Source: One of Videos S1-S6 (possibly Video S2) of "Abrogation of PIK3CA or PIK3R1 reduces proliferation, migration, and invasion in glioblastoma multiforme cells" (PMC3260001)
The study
The authors use lentiviral shRNA to lower two subunits of the enzyme PI3K, the catalytic p110α (gene PIK3CA) and the regulatory p85α (gene PIK3R1), in cancer cell lines, and test growth, migration and invasion.

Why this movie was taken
It belongs to the migration assay. All six videos show SKMG26 glioblastoma cells on fibronectin: untreated, with empty vector, with PIK3CA shRNA, with one of two PIK3R1 shRNAs, or with both genes targeted. The treatment here is not known. Single panel, grey light-microscope image with no fluorescent marker. Coloured dots and lines are tracks of individual cells, made by hand in ImageJ; the paper gives no meaning for the colours. Imaging began 48 h after plating, one image every 5 min for 24 h; the file has 144 frames, so its frame interval is uncertain. No scale bar or clock.

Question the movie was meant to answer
How do individual cells move on fibronectin, how far and how fast?

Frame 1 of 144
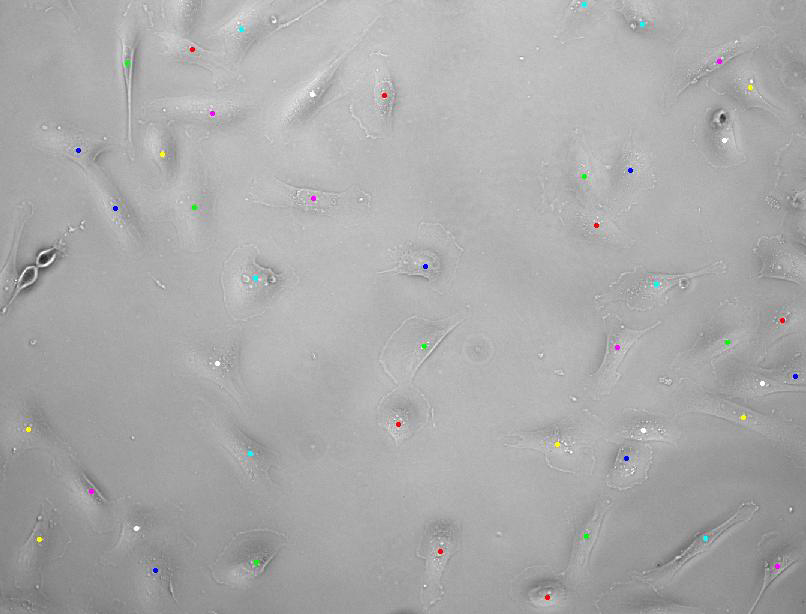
These are human SKMG26 glioblastoma cells crawling singly on fibronectin, which cells generally grip through integrins. In migrating cells, actin assembly pushes a thin lamellipodium forward, new adhesions anchor it, and myosin contraction brings up the cell body and frees the rear. PI3K commonly feeds into this cycle: p85α stabilises p110α and docks it at activated receptors, and p110α makes the membrane lipid PIP3, which helps recruit activators of Rac and so favours protrusion at one edge. The experiment asks how far and how fast cells move when one or both subunits are lowered, but the treatment here is unknown, so shape alone cannot reveal PI3K status.

After two days on the substrate, most cells are firmly attached and flat, and they are sparse enough to have open fibronectin around them, though some touch or overlap. Their polarity varies: some are long spindles with drawn-out processes, while others spread broad, ruffled margins, as the cell beside the small cluster in the close-up does around much of its edge. Two joined, rounded, highly refractile bodies near one border are probably weakly attached, perhaps dividing or dying. Each tracked cell carries only a starting dot, so a broad edge suggests a direction of travel but does not yet show movement.

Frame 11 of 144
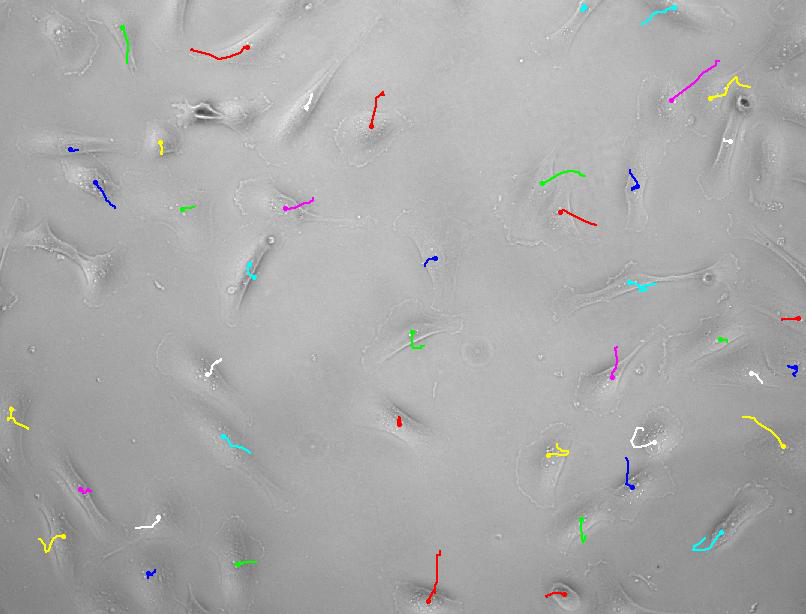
The population is both crawling and proliferating. In the close-up, a flat tracked cell rounds up by frame 4, keeping a beaded retraction fibre on the substrate, and splits into two round daughters by frame 8. One daughter respreads first, and its sister is following by frame 11. The tracker drops this cell at division. Mitotic cells generally dismantle most adhesions and stiffen their cortex, then rebuild adhesions and protrusions. The joined refractile bodies noted earlier flattened within a few frames, so they were almost certainly daughters finishing division, not dying cells.

Migration varies widely between cells. Some travel along fairly straight paths, while others jitter or turn back. One spindle extends a broad lamellipodium and advances behind it, trailing a thin tail, which fits protrusion coupled to rear retraction. The broad cell bearing small vesicles instead collapses into a spindle between frames 6 and 8 with little displacement, probably because its lamella retracted without one dominant front. This variability does not identify the treatment.

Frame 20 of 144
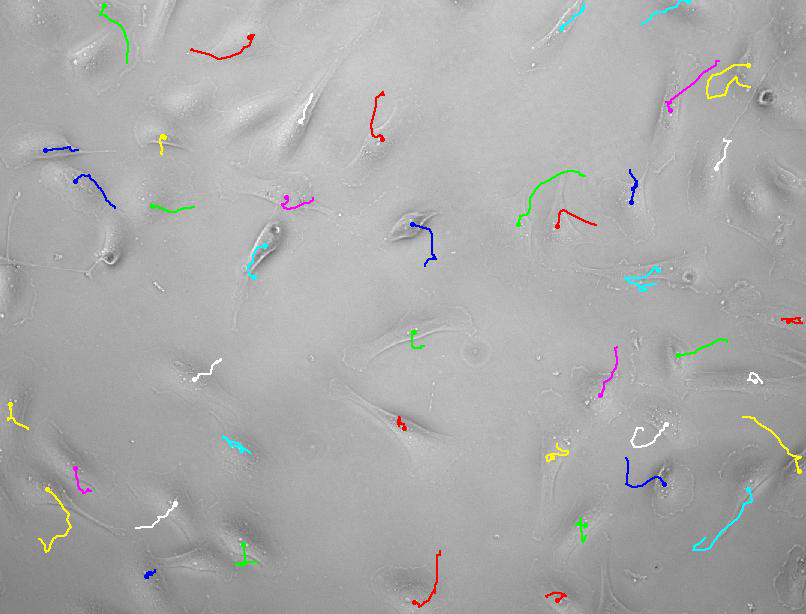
Reversal and turning now limit how far many cells get, because protrusion and retraction often fall out of step. In the close-up, one cell loses its long rear tail by frame 15, yet instead of gaining ground it backtracks between frames 17 and 19 almost to where it started. Release of the tail therefore did not commit it to a front; a competing protrusion or contact with its neighbour may have won. The broad ruffled cell beside the cluster narrows and turns, probably as its lamella was withdrawn.

Other cells hold one direction: a cell near the lower border runs nearly straight, suggesting a stable leading edge. An untracked branched cell keeps its foot stretched until frame 19, then pulls it in by frame 20, leaving a thicker body with thin fibres still attached. This fits myosin tension abruptly breaking adhesions, though early mitotic rounding is possible.

The late daughter has now respread, completing that division.

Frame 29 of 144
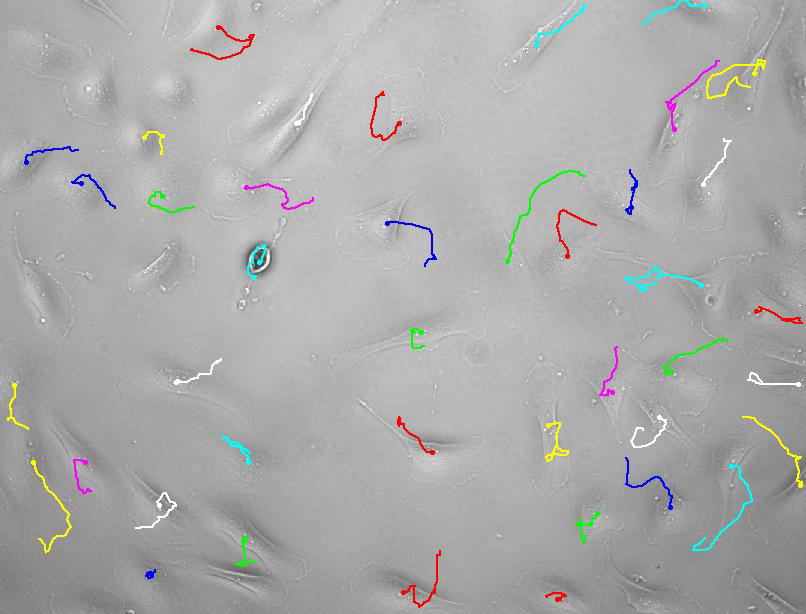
The glioblastoma cells keep switching between adhesion states. In the close-up, a tracked spindle draws in its lower foot and rounds into a refractile body between frames 26 and 29, leaving beaded retraction fibres at both ends. This resembles the earlier cell that divided, so it is probably entering mitosis, but no cleavage is visible yet and detachment or death remains possible. Its track now curls in place because the cell has stopped crawling.

The branched cell was not in early mitotic rounding: it releases its fibres by frame 21, respreads, and stretches into a spindle by frames 25–26. Its tail then snaps in at frame 27, and by frame 29 it has a broad margin. Fast retraction followed by slower spreading fits contractile tension breaking rear adhesions before actin rebuilds a lamella.

The central spindle that had stalled now advances behind a broad front while dragging a long tail, so a cell's pauses need not reflect a fixed inability to migrate.

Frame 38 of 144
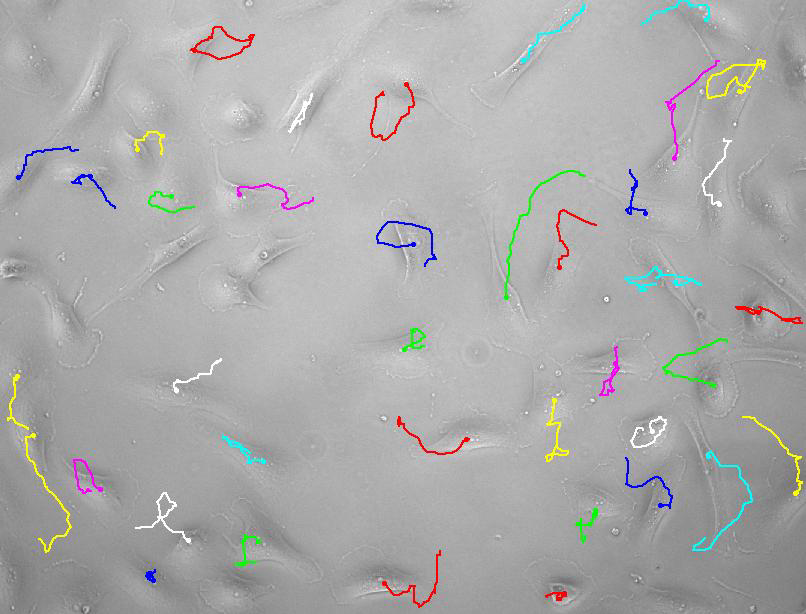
The suspected mitosis is confirmed: by frame 30 the rounded cell has cleaved into two daughters, lying along the axis of its retraction fibres. Their waist narrows to a thin neck at 33 as they stretch in opposite directions, but they do not crawl apart; at 38 they are flat and still meet at that waist, one with a fan-shaped lamella and the other drawn out along the old upper fibre. In other adherent cells such fibres guide the spindle and serve as a memory along which daughters respread (PMC7614879), and probably do so here. The tracker again drops the dividing cell.

The untracked branched cell polarises steadily. Its broad margin narrows from frame 31, and its body moves away from a tail that thins without letting go, so the front is outpulling rear release.

Distance travelled and ground gained now separate clearly. One tracked cell closes a loop back to its start and the central cell nearly does, whereas the straight runner keeps its heading. Path length therefore measures motility, and net displacement measures how long polarity persists.

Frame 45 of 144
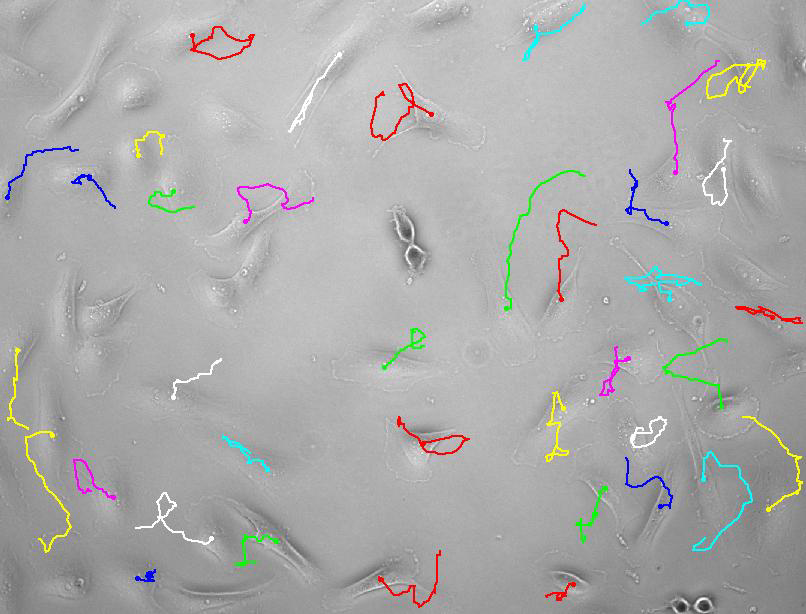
Two more glioblastoma cells divide, one of them a tracked cell near the middle that had been crawling in a loop. It is flat at frame 40, retracts at 41, is round at 43 with beaded fibres at both ends, and is two round daughters by 44. By 45 they lengthen along those fibres, strengthening the idea that retained adhesions guide respreading. The second pair, at the lower border, is still round. Rounding to cleavage in three or four frames would be quick at 5 minutes each, and fits human mitosis better at about 10, so alternate images may have been dropped.

Crawling cells also repolarise. In the close-up, a tracked cell loses its upper tail between frames 41 and 43, swings into a spindle and advances a lamella from the opposite end, probably because tail release freed its body to follow that front. A nearby looping cell leaves its loop behind a new broad lamella, while a lower cell doubles back.

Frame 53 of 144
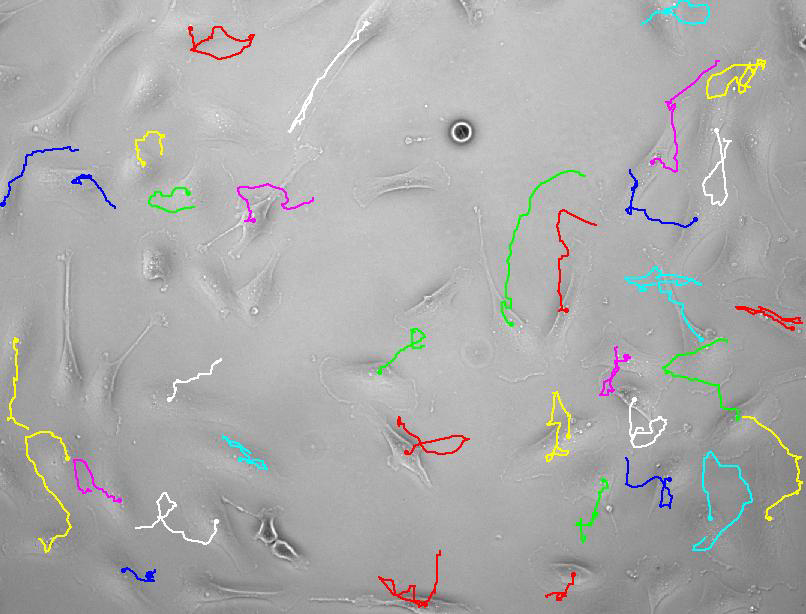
Division again drives the largest changes. The middle pair finishes separating: each daughter spreads a lamella at its outer end by frame 46, and at 48 they pull apart with only a thin strand between them, probably the intercellular bridge. By 49 only stubs remain, and by 53 the upper is a flat crescent and the lower a spindle. Opposed crawling visibly stretches the bridge, but whether it helps cut it is open: traction was long thought to break bridges, yet in HeLa cells bridge tension delays abscission (PMC9730121). The lower-border pair also flattens, while a tracked cell near the lower left rounds by 48 and has cleaved by 51.

The upper looping cell had been advancing behind a broad lamella, but at 50 it contracts with its tail still attached. By 52 it is a refractile sphere, leaving a beaded tail remnant on the substrate. It is probably entering mitosis, though no cleavage is visible and detachment or death remains possible.

One central crawler stalls, then edges forward as its unreleased tail stretches into a thin thread. Another cell breaks from back-and-forth movement into a straight run.

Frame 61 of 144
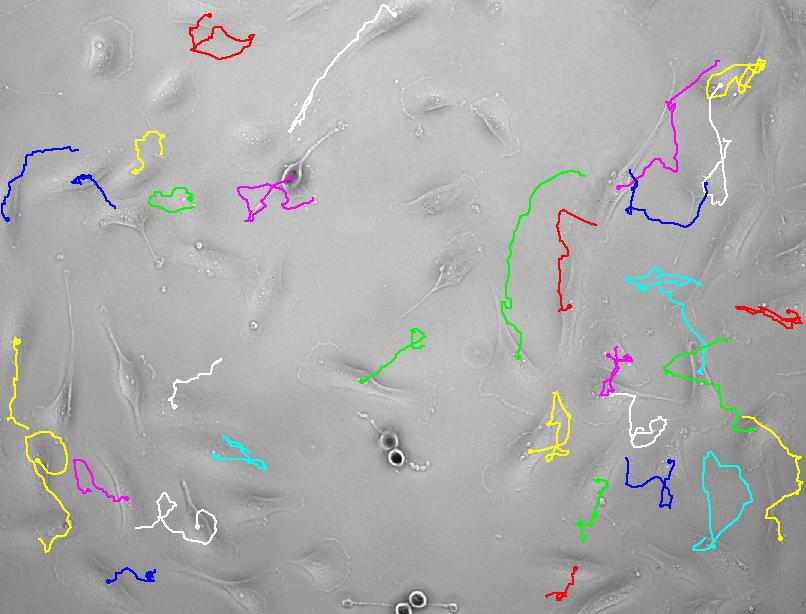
The suspected mitosis is confirmed: the refractile sphere cleaves by frame 54. Its daughters part by 56, one fans out a lamella at 57, and both are flat, separate cells by 61. Two more tracked cells follow. The central looping cell contracts at 57, is round at 58 and split by 60, but its daughters form about 35° off the line of its beaded retraction fibres and only begin to swing toward that line by 61. The lower-border cell cleaves by 61 about 40° off its own fibres. Fibre guidance of the division axis is therefore at best a bias, even where adhesions persist on both sides.

In the close-up, a tracked cell pulled between two processes loses its lower one by about 57, and its body then moves toward the upper by 61, thickening as it goes. Myosin tension probably drew it toward the surviving adhesion; early mitotic rounding is possible. Nearby, a symmetric spindle breaks symmetry between 58 and 61, spreading a broad front while its opposite end thins to a tail. This suggests that one protrusion won before the rear detached.

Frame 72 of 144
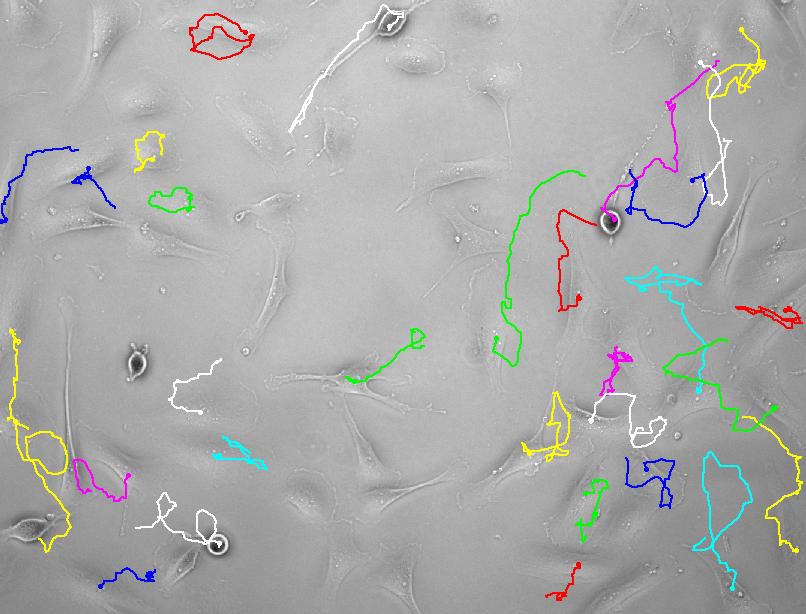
Mitosis keeps pulling glioblastoma cells out of migration. The tracked cell I thought was being drawn toward its surviving adhesion was in fact entering mitosis: it is a sphere by frame 63, cleaves by 65, and its separated daughters respread from 67 to 70. The two pairs already split at 61 are spreading by 63, a rapid return to adhesion.

Four more cells round up by 72, three of them tracked. The tracked cell at upper right leaves a long beaded trail of retraction fibres. An untracked spindle in the close-up first develops a ragged margin at 67–68, then draws in both processes and becomes a compact refractile body with short stubs. Mitotic entry is likely in all four, but none has cleaved, and death remains possible, especially for the ragged one.

The central crawler sends out a long process tipped by a small lamella, yet its body gains little ground, probably because rear adhesions still hold it. Near the lower right, a formerly looping cell now runs outward, while the once-straight runner doubles back, so persistence is temporary.

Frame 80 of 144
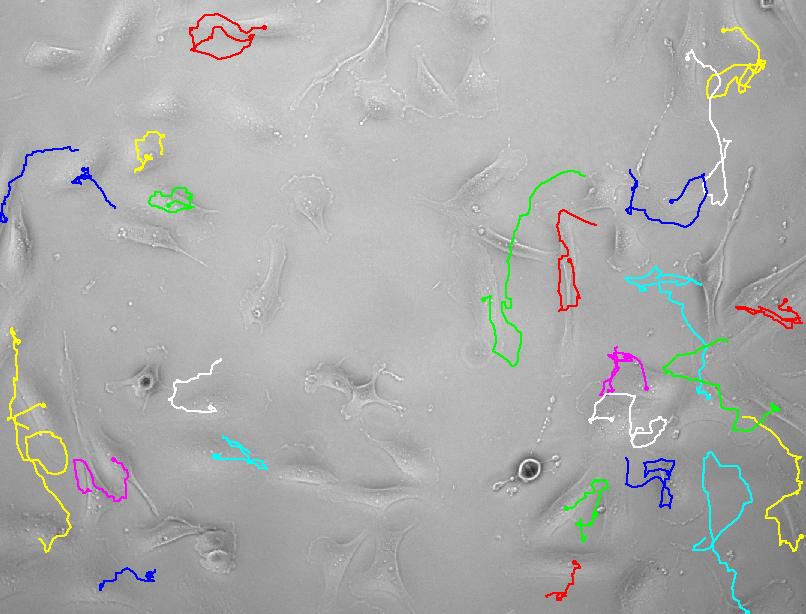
Mitosis dominates this stretch, and all four rounded glioblastoma cells were entering division. The top and upper-right tracked cells have each cleaved by frame 75 and their daughters are spreading by 80; the lower-left one stays spherical until 76 and cleaves at 77, about eight frames after it rounded. The ragged untracked cell is two-lobed at 76; at 77 one lobe is already flattening while the other stays a small dark sphere, which only starts to spread at 80. Its daughters are probably readhering unevenly, though injury to the slower one cannot be excluded. An untracked cell at the lower-left border also divides by 75.

In the close-up, a tracked cell still stretched between long processes at 73 is a sphere by 75, two daughters by 77, and flat again by 80. Mitotic entry therefore overrides even extended adhesions quickly. A second tracked cell rounds by 79, leaving beaded retraction fibres, but has not cleaved.

Two tracked crawlers beside them head back alongside their earlier paths. One stays a narrow spindle, so its direction probably reversed along an existing axis, adding path length while losing net displacement.

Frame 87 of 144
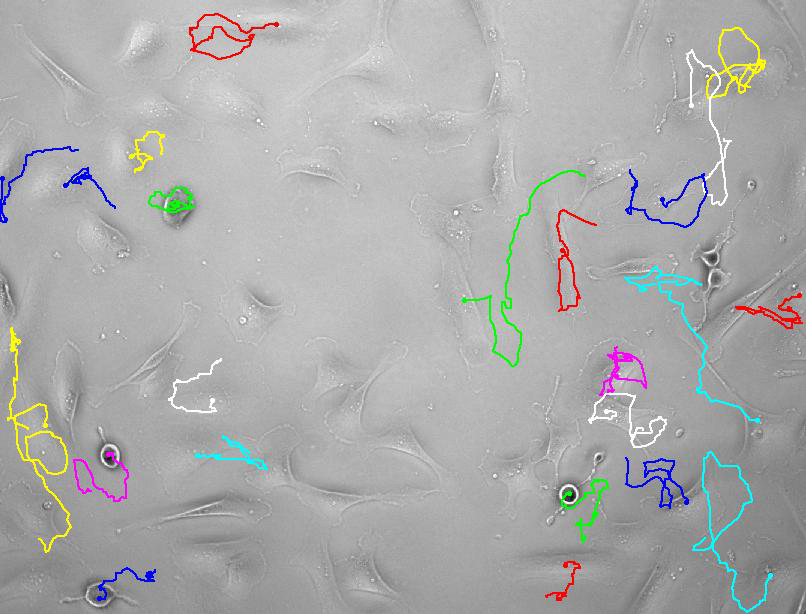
Mitosis keeps interrupting migration, and the rounded tracked cell in the close-up was indeed dividing: it cleaves by frame 81, and its daughters are flattening by 83. A long-branched neighbour rounds at 81, becomes a sphere at 82 and has split by 84; by 87 its daughters taper along the old fibre axis, again fitting respreading on retained adhesions. Another tracked cell contracts by 85 and is a sphere by 86, while three more round or condense on the left by 87. Mitotic entry is likely in all four, but none has cleaved. The ragged cell's slow daughter also readheres: its dark body flattens by 82, and two flat cells then lie where the mother stood, one a long spindle and the other broad, so the delay was not death.

A tracked cell nearby spreads a broad, curved lamella from 83, and its body doubles back toward it by 85, probably because this new front outcompeted the old one. Two other tracks end after reaching the border, so leaving the field, as well as division, shortens some migration records.

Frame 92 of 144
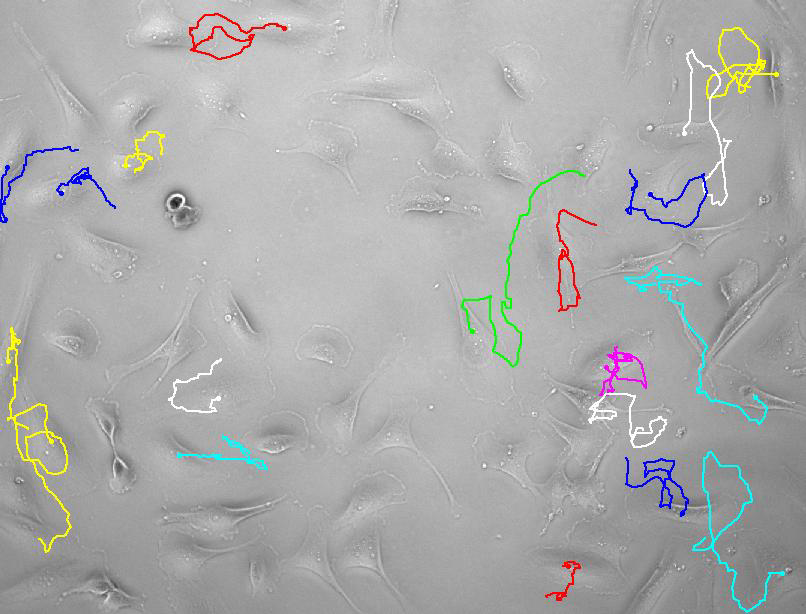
All four suspected mitoses now reach cleavage. The lower-right sphere elongates at frame 88 and is two daughters by 89; the left one shows a dark bar across its middle at 88, probably its metaphase plate, and splits by 89; the lower-left follows at 90. The upper-left cell stays spherical until 91 and is two bodies at 92, one already ragged and flattening beside a still-refractile sister, so its daughters are readhering unevenly. In the close-up, the left pair separates along its retained fibre, and by 92 both daughters spread outward while a narrow bridge still joins them. The lower-right daughters instead lie oblique to their fibres, again making fibre guidance a bias rather than a rule.

An untracked spindle shows how crawling cells repolarise: it broadens its front at 89, and by 90 its tail has retracted and its compact body sits behind a wide lamella, as expected if contractility breaks rear adhesions once the front is anchored. A vesicle-bearing neighbour narrows instead.

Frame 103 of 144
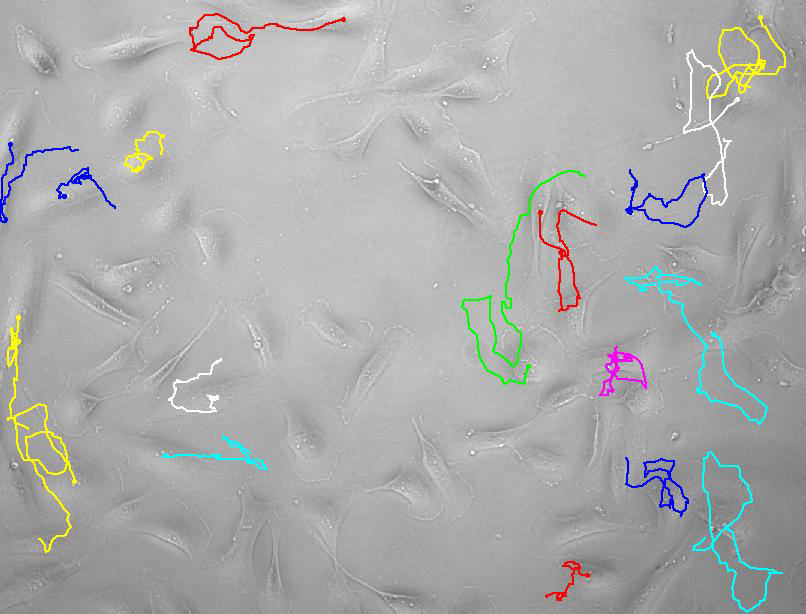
Division and crawling overlap as newly split glioblastoma daughters pull themselves apart. In the close-up, a tracked cell is a sphere by frame 94, cleaves at 97, and by 99 its daughters are elongating away from a narrow waist. At 101 each has a broad outer lamella while one long, thin strand joins them; by 103 no strand is visible. This supports the idea that outward traction stretches the intercellular bridge, although a strand too thin to see could persist. A large untracked cell at the right border retracts to a refractile spindle by 97, rounds by 99, splits by 101, and is flattening by 103. The slow upper-left sister also respreads, so its delay was not a failure to readhere.

Among crawlers, the top cell runs nearly straight, suggesting a stable front. An upper-right cell instead turns away from a beaded retraction fibre left on the substrate, while the formerly outbound lower-right cell doubles back, probably after a new front won.

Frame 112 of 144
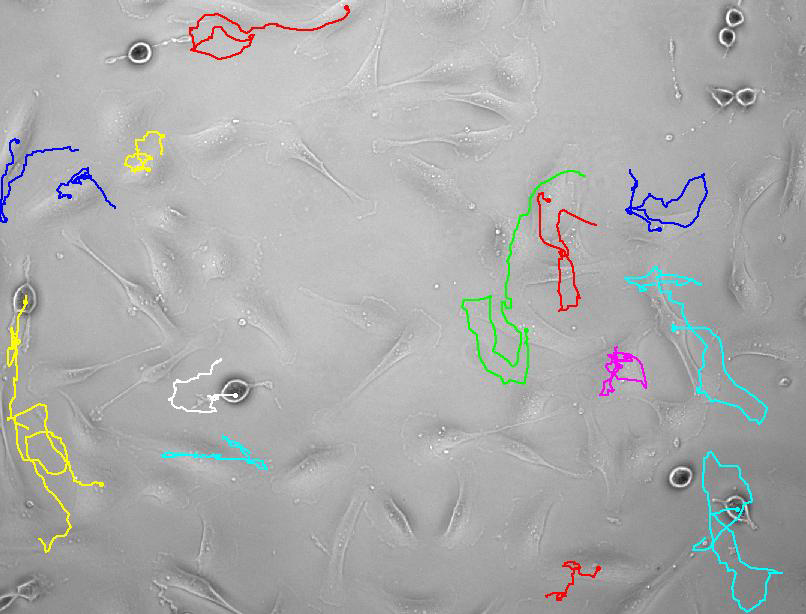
Mitosis again halts migration in several glioblastoma cells close together in time. The two looping tracked cells at upper right are still flat at frame 107, are round by 109, and have each cleaved by 111. Their neighbouring, nearly simultaneous divisions could mean they are sisters, but this movie does not show their origin. In the close-up, one pair already lengthens by 112 around a narrow waist, while the older beaded fibre remains on the substrate, so that adhesion remnant outlasts the cell's departure and division. An untracked lower-left cell also splits by 111 and is respreading.

Five more cells, four of them tracked, round up by 112, several still anchored by retraction fibres. Mitotic entry is likely, but none has cleaved.

Remaining crawlers gain little ground: the central one edges back, and its neighbour hooks around. Near the right border, a narrow cell at 109 spreads a broad curved lamella by 111, probably as renewed actin assembly rebuilds its front.

